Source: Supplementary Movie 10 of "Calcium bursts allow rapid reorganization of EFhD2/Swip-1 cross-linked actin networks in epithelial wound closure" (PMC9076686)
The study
The authors study Swip-1 (EFhD2 in mammals), an actin-binding protein with calcium-binding EF-hands, in Drosophila macrophages, mouse melanoma cells and purified actin. For a living tissue, they use a laser to destroy single larval epidermal cells in the abdomen of early Drosophila pupae and film the surrounding epithelium.

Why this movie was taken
It introduces the single-cell wounding model in wild type (label WT). The view is the abdominal epidermis of a pupa 18 h after puparium formation, a single layer of large polygonal epithelial cells up to 70 µm across. Lifeact-eGFP, which labels F-actin, is driven ubiquitously with da-Gal4 and shown in grey; brighter means more labelled F-actin. Single panel, spinning-disk microscopy, one image every 30 s for 60 min. Ablation starts at t = 0; the ablated cell is not marked. The printed clock reads 00:00 in both the first and last frames, probably because it wraps at 60 min. Scale bar 25 µm.

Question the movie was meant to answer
How do F-actin and cell shape behave around the wound and in the wider epithelium after one cell is destroyed?

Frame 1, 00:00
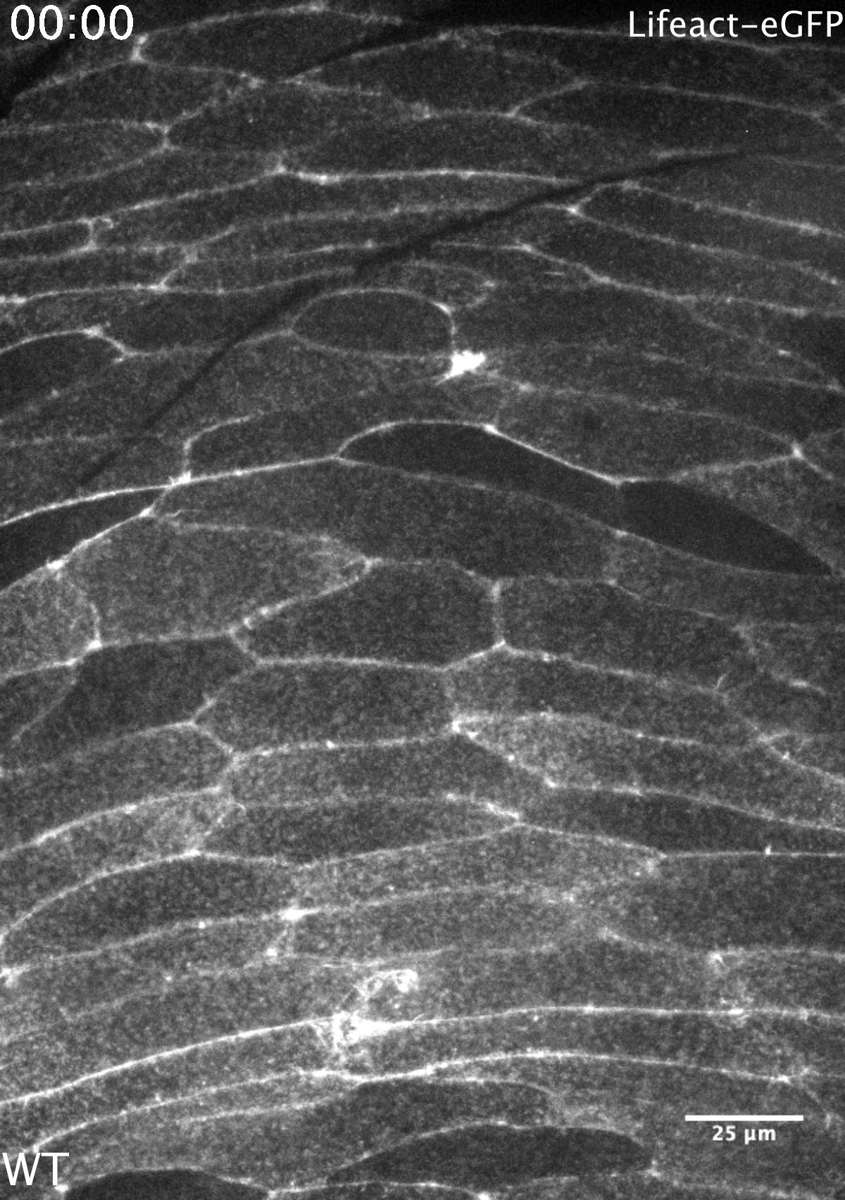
The abdominal epidermis of the young pupa is a barrier one cell thick, built from large larval cells held together by junctions. These cells no longer divide and will later be replaced by adult histoblasts, so at this stage a gap has to be closed by existing neighbours changing shape. In other epithelia, cortical actin and myosin keep junctions under tension, and after damage calcium enters the surviving cells and drives actin rearrangement, either as a contractile cable around the hole or as lamellipodia crawling into it. Killing one cell will test which of these the neighbours use, and how far the mechanical disturbance spreads.

At this moment the sheet looks intact and at rest. F-actin forms continuous thin belts along shared borders, strongest at many of the vertices where three cells meet, while cell interiors carry only a fine, diffuse Lifeact signal. Most cells are stretched along a common axis, suggesting anisotropic tension, though shape alone cannot prove it. A few cells are much dimmer inside but keep smooth outlines, so they probably express less reporter or lie slightly out of focus. Isolated actin-rich clusters sit at some borders, perhaps protrusions or underlying macrophages. No actin ring or broad lamellipodium yet marks a wound.

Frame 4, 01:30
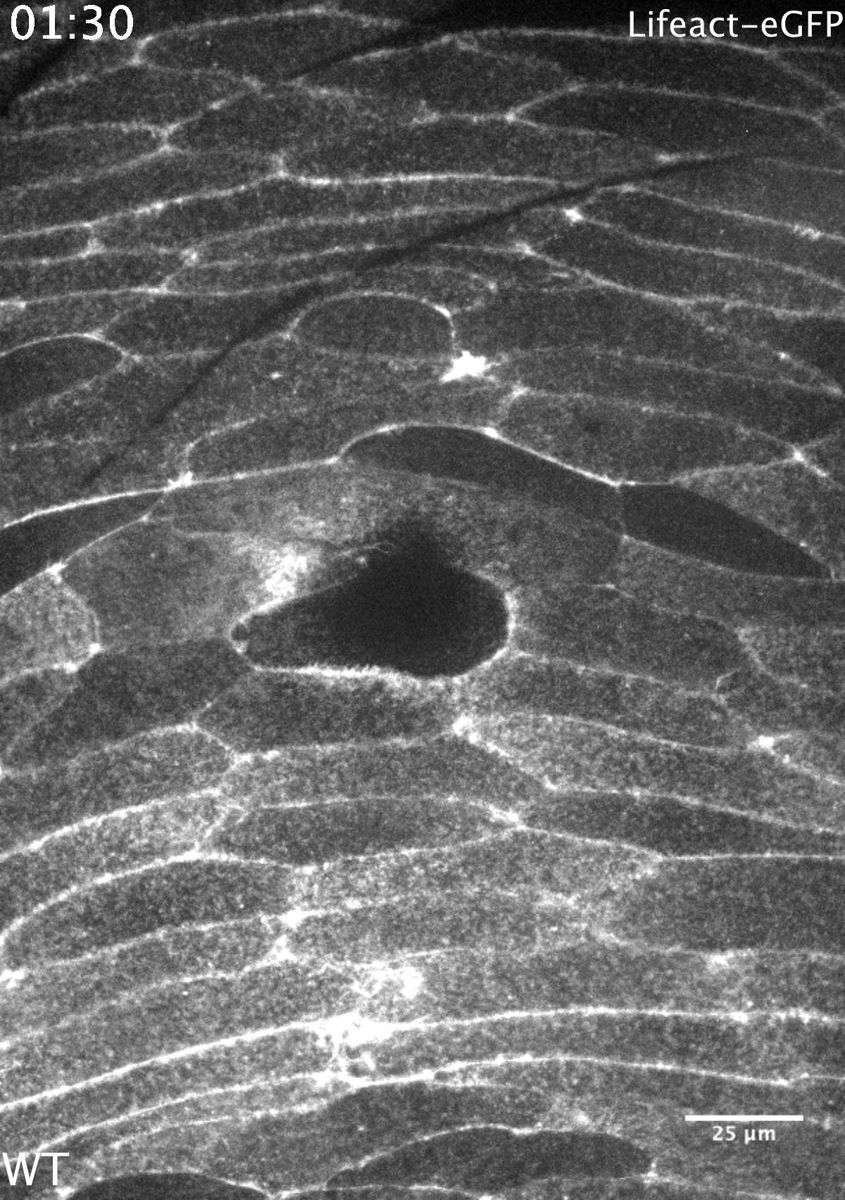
The laser has killed one polygonal cell, and its surviving neighbours recoil from it while already building F-actin against it. By 00:30 a round hole opens beside the cell's border with its upper neighbour. Lifeact then fades through the rest of the cell over the next minute, so the cell is probably leaking cytoplasm and losing its actin network through a ruptured membrane; instant bleaching would not spread like this. The shared border there is lost and the adjoining part of that neighbour also darkens, so it may be damaged too.

The right margin springs outward by about 3 µm and the lower one by 1.5-3 µm, while the left tip and the distant rows shift by less than 1 µm. The cells were therefore probably held under tension, released mostly close to the wound. F-actin thickens along the wound-facing edges from 01:00, most clearly at the lower edge, where short spikes project into the gap. The upper-left neighbour gathers a diffuse patch slightly back from its edge. Calcium entry could trigger this rapid assembly, but it is not imaged. Neither a complete cable nor a broad lamellipodium has formed.

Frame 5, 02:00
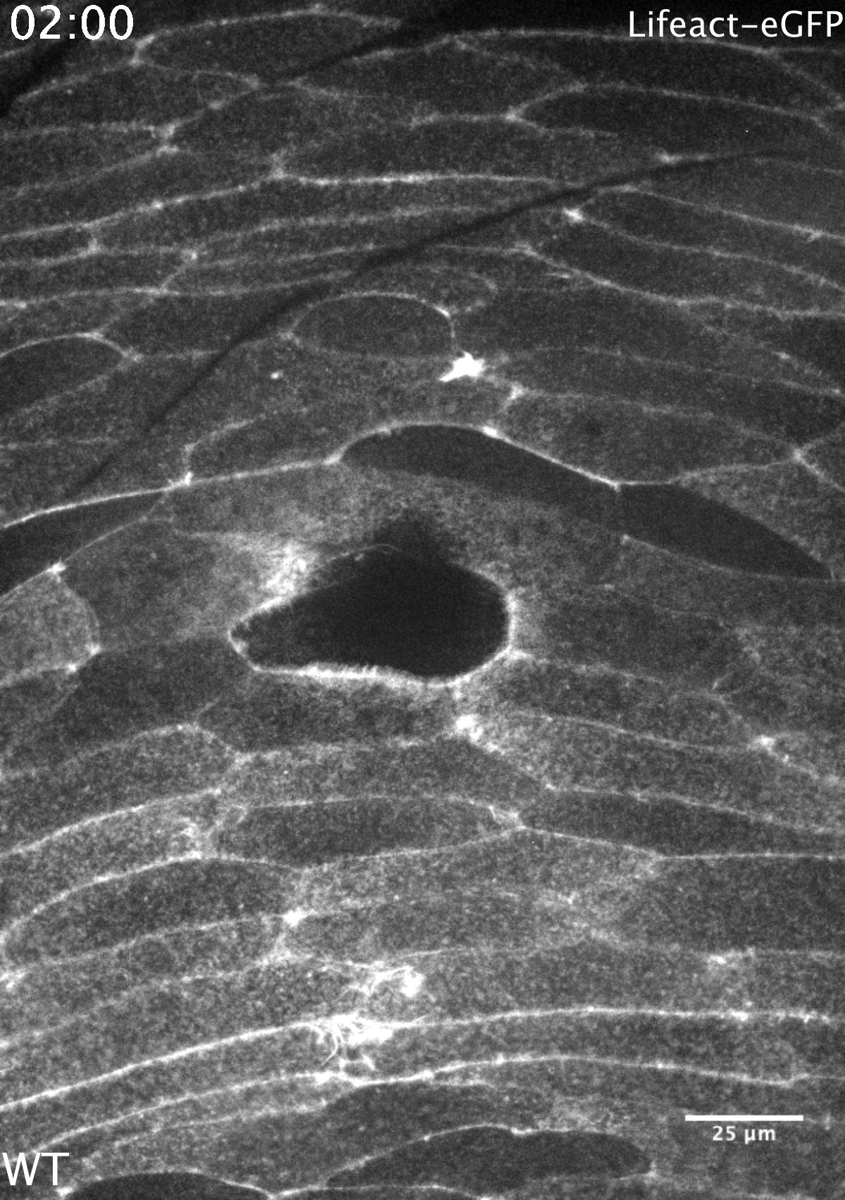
The surviving neighbours are still strengthening their wound-facing cortex, but this has not yet started to close the gap. The lower neighbour leads: its F-actin band is brighter and thicker, and its short spikes now form a denser comb pointing into the space. Such spikes suggest filament growth against the membrane, probably by formins or Ena/VASP, rather than a purely contractile cable. The left and right ends also carry F-actin, while the upper-left neighbour keeps its patch set back from the edge, so assembly remains uneven from cell to cell.

The last haze in the dead cell's left end has nearly gone, which fits continued loss of its contents. The darkened part of the upper neighbour is no larger and looks slightly less dark, so that cell may be resealing. Some nearby junctions look fainter, perhaps because actin is being redistributed or focus has shifted. The distant branched clusters have rearranged their fine processes but have not moved toward the wound.

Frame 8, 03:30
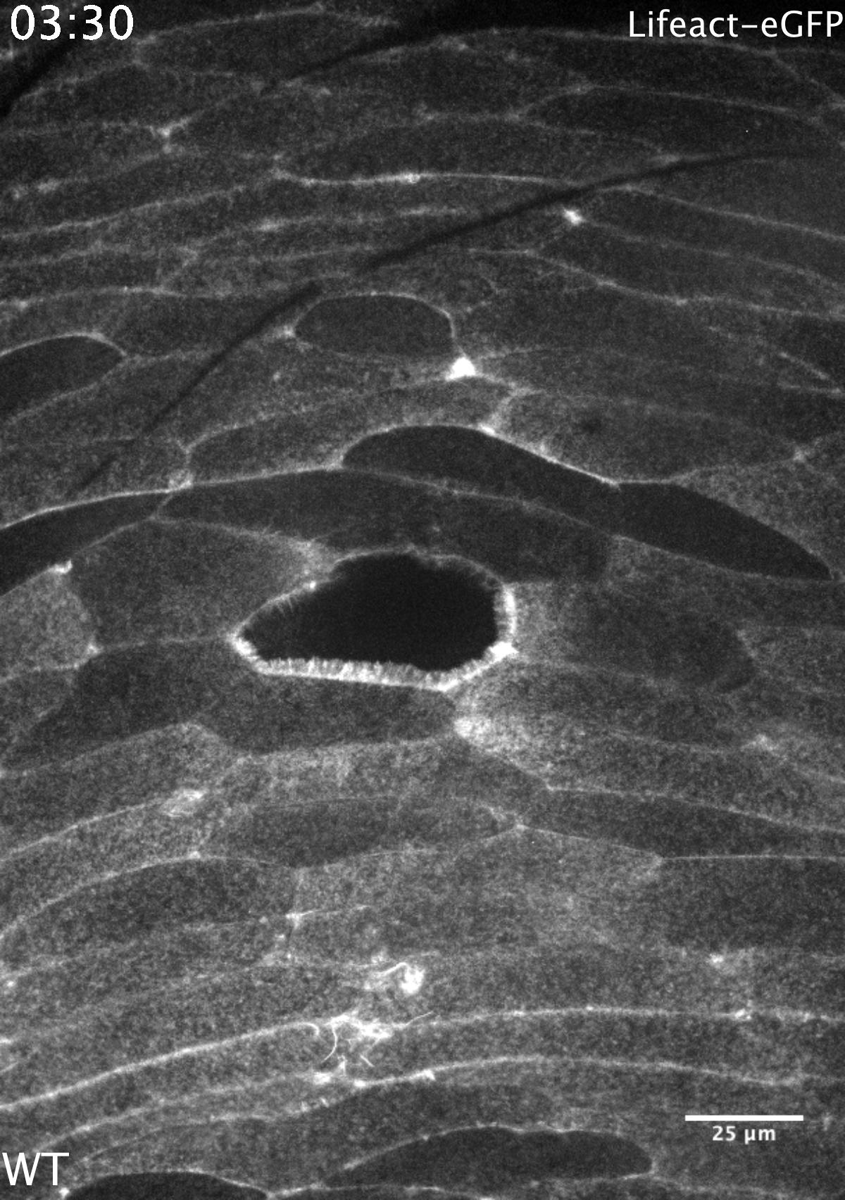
The lower neighbour has started crawling into the gap: its spike comb has become a ribbed, F-actin-rich sheet a few micrometres deep. A bright line stays in place at the sheet's base while its front advances, so this edge grows by protrusion, not by being pulled in. In this tissue, wound-edge lamellipodia need the WAVE complex and Arp2/3 (PMC11519390), so my earlier emphasis on formins or Ena/VASP was too narrow. The right edge is also widening with short spikes, and the upper-left neighbour sends out a few thin ones as its set-back patch disperses, perhaps by disassembly or by supplying actin to the edge.

The upper neighbour's dark patch fills in and a thin, continuous F-actin edge appears there, supporting resealing. Diffuse Lifeact that had risen inside the upper and lower neighbours by 02:30 then falls, most sharply in the upper cell, while the cell behind the lower neighbour brightens by about a quarter. Because one row falls as the next rises, a transient cortical F-actin pulse passing outward explains this better than focus; reporter loss may add to the upper cell's dimming. The gap narrows only slightly, and no uniform ring has formed.

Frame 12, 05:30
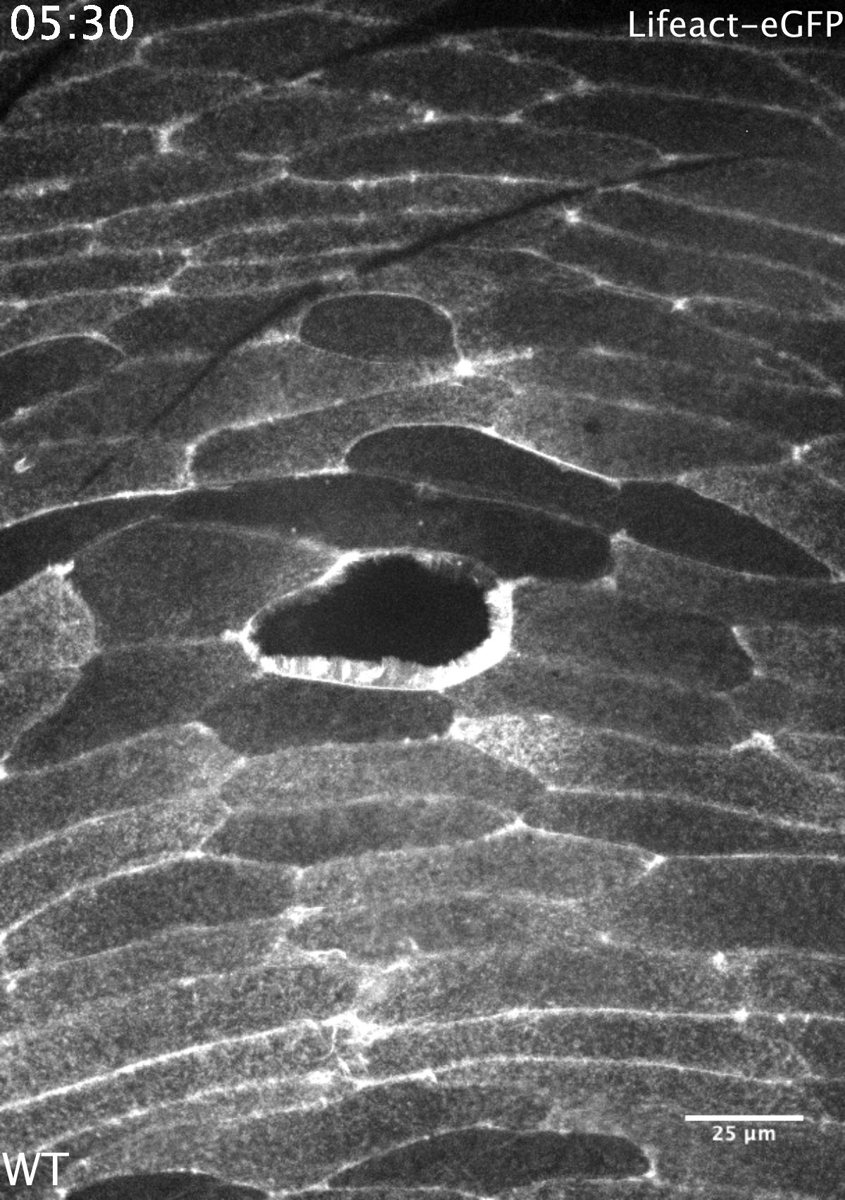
The neighbours have recruited almost the whole wound margin into one F-actin-rich front, and protrusion still dominates. The lower cell's ribbed lamellipodium has deepened to roughly 5 µm, and the right side now carries a similar broad sheet that merges with it at the corner. At the upper left, the set-back patch is largely gone as a bright, streaked edge forms just ahead of it; this strengthens the idea that its actin was reused there, though local assembly would look the same. The upper neighbour now extends a faint, ragged sheet despite its dim interior, so it survived and kept a working cytoskeleton.

The gap shrinks only slightly, mostly at its ends. The lower sheet's base bows outward by about another 1 µm, arguing against strong purse-string contraction so far. Diffuse Lifeact in the second-row cell behind the lower neighbour peaks near 04:30 at nearly 1.5 times its starting level relative to far rows, and a second-row cell beside it becomes speckled, while most first-row interiors sink below theirs. The outward pulse of cortical F-actin therefore continues. A focus change could sharpen borders but would not separate adjacent rows in this way.

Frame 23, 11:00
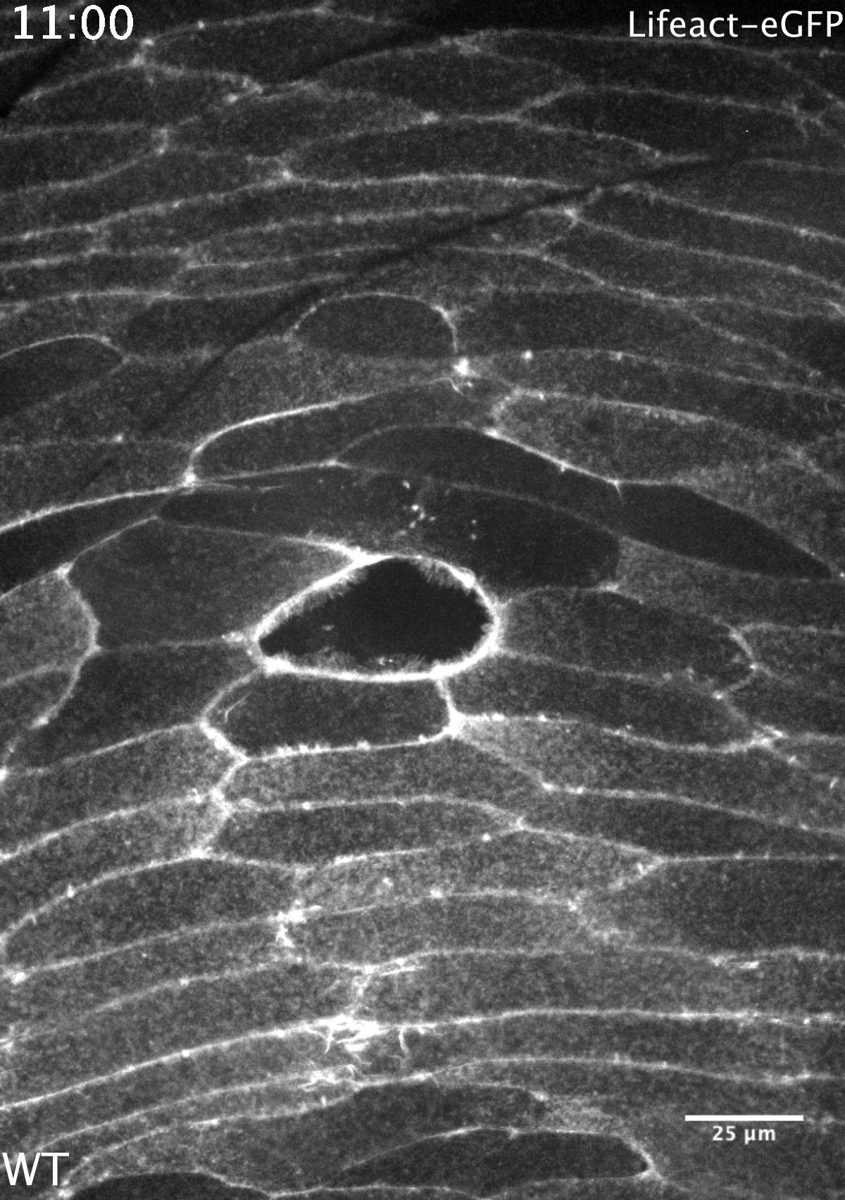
The neighbours are shifting from broad protrusion to a continuous actin cable, which now appears to be drawing the margin inward. The lower cell keeps its ribbed lamellipodium until about 08:00, then loses most of it, leaving short spikes, while the line at its base thickens and joins the other edges into one band. That base straightens and moves in about 2 µm, and the band moves in by a similar 2-3 µm at the left and right ends. The open gap shrinks by only about 15% because the sheets shorten as their bases advance. This suggests myosin-driven contraction, though myosin is not imaged, so my argument against a purse string applies only to the first minutes.

The lower cell also reinforces its side and rear borders: the rear border's contrast roughly triples while borders far from the wound change much less. Junctions in the next rows strengthen too, as a speckled second-row cell fades. Such selective changes favour a real cortical response, probably load-bearing reinforcement, over a focus shift alone. Bright puncta appear in the dim upper neighbour by 06:30 and persist; they could be actin-coated vesicles or debris.

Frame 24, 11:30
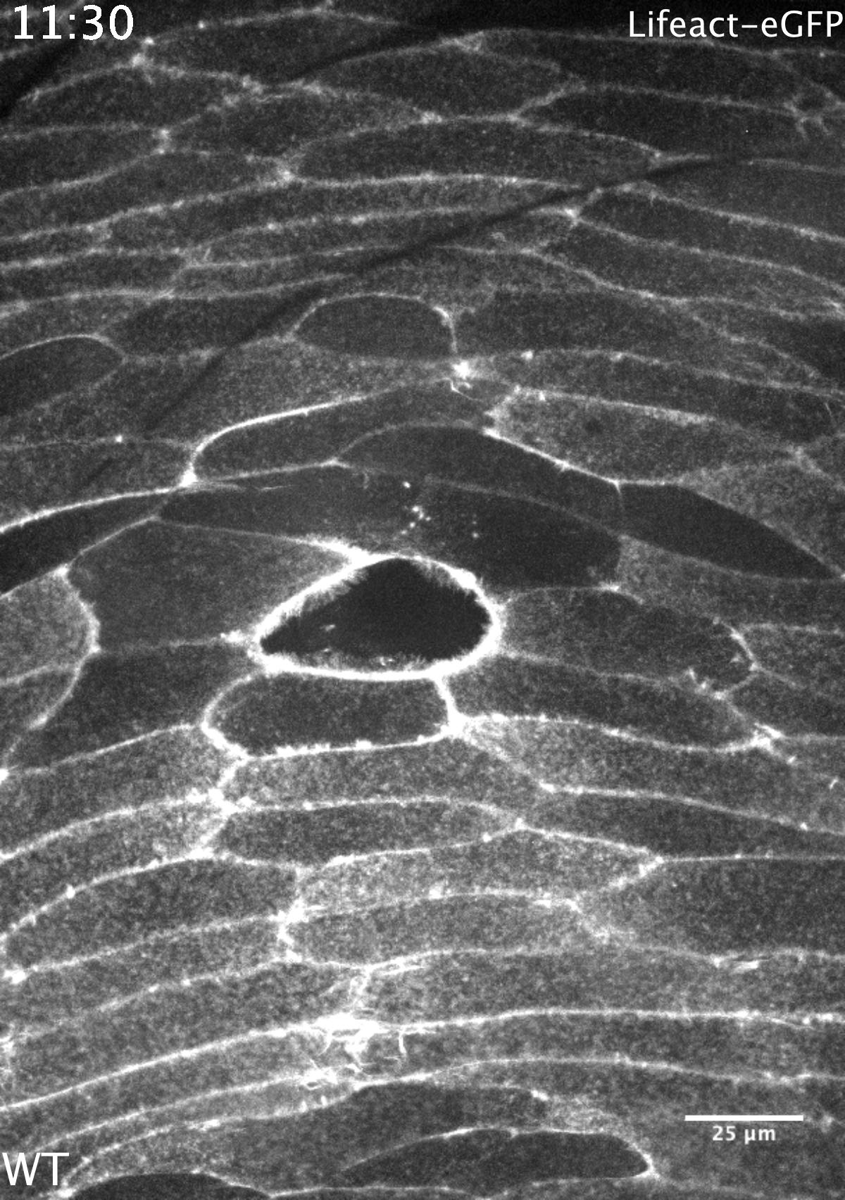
The cable-bearing neighbours hold their position over these 30 seconds. The F-actin band around the wound stays continuous and the gap keeps its size and outline, with short spikes still along the lower edge and ribbed fringes at the upper left and right. A pause this short says little about tension, since the margin had moved only about 2-3 µm over the previous several minutes.

Lifeact looks crisper along the lower neighbour's rear border and along junctions several rows away, and faint streaks fan from that cell's lower right vertex into the adjacent second-row cell. The streaks could be actin bundles anchored at a loaded vertex. However, near and distant borders sharpen together within one frame, so a small focus change probably explains much of this, and the sharpening adds no support for my idea of spreading reinforcement. A short filament inside the lower neighbour fades, and the distant branched clusters reshape their fine processes without approaching the wound.

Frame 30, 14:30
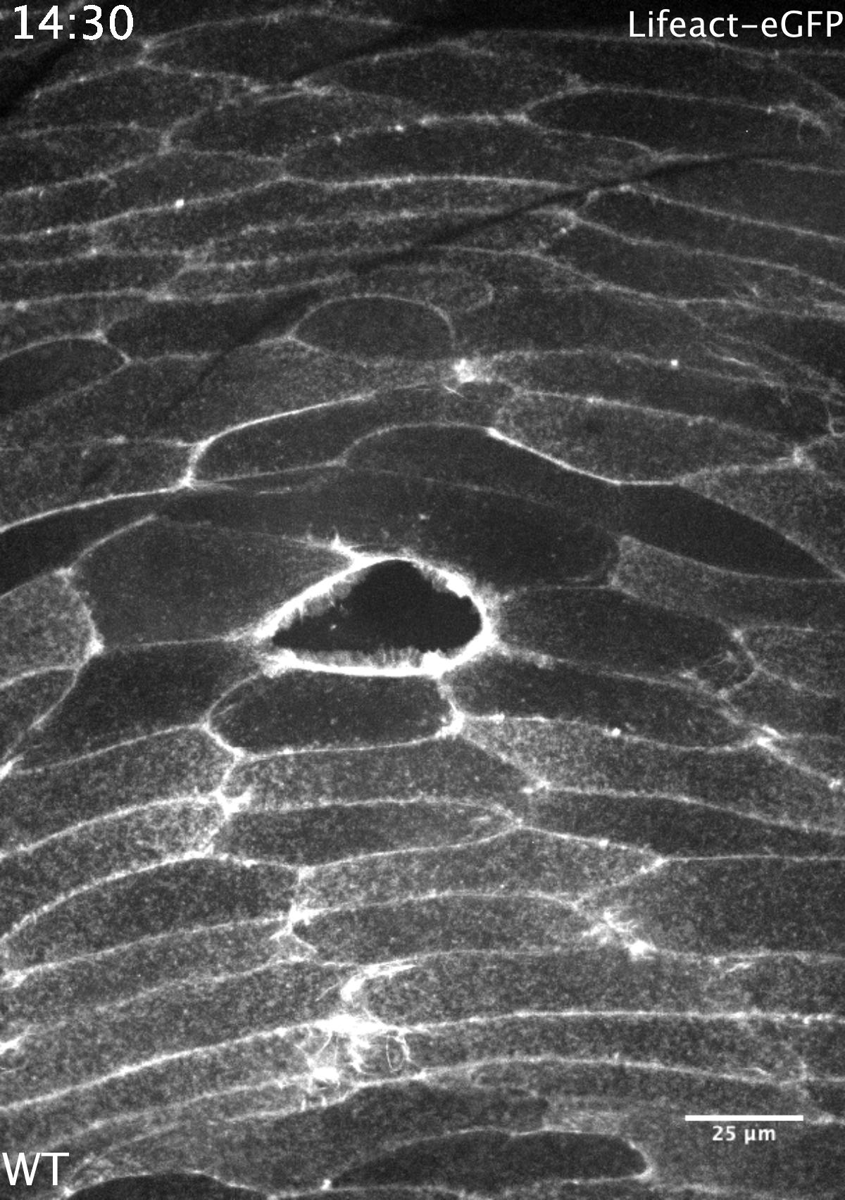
The neighbours now run cable and protrusion together. The F-actin band stays continuous while the left end, the right end and the lower margin each move in by about 1.5 µm; only the upper margin holds, so the gap is narrowing from three sides and loses nearly a fifth of its area. From about 12:30 the lower neighbour regrows a ribbed fringe of a few micrometres from the cable's inner face, so my "shift from protrusion to a cable" was too sequential: lamellipodia can return while a cable is in place. A bright knot forms where the lower and right cells meet at the margin, possibly a junction anchoring the cable across cells.

The lower neighbour's side and rear borders thin and second-row speckle fades, so the reinforcement I described was transient, although bleaching or focus may add to the fading. The upper neighbour's puncta largely disappear, consistent with cleared vesicles or debris. Rows below, a branched F-actin cluster emerges, perhaps a macrophage under the sheet, with no visible advance toward the wound.

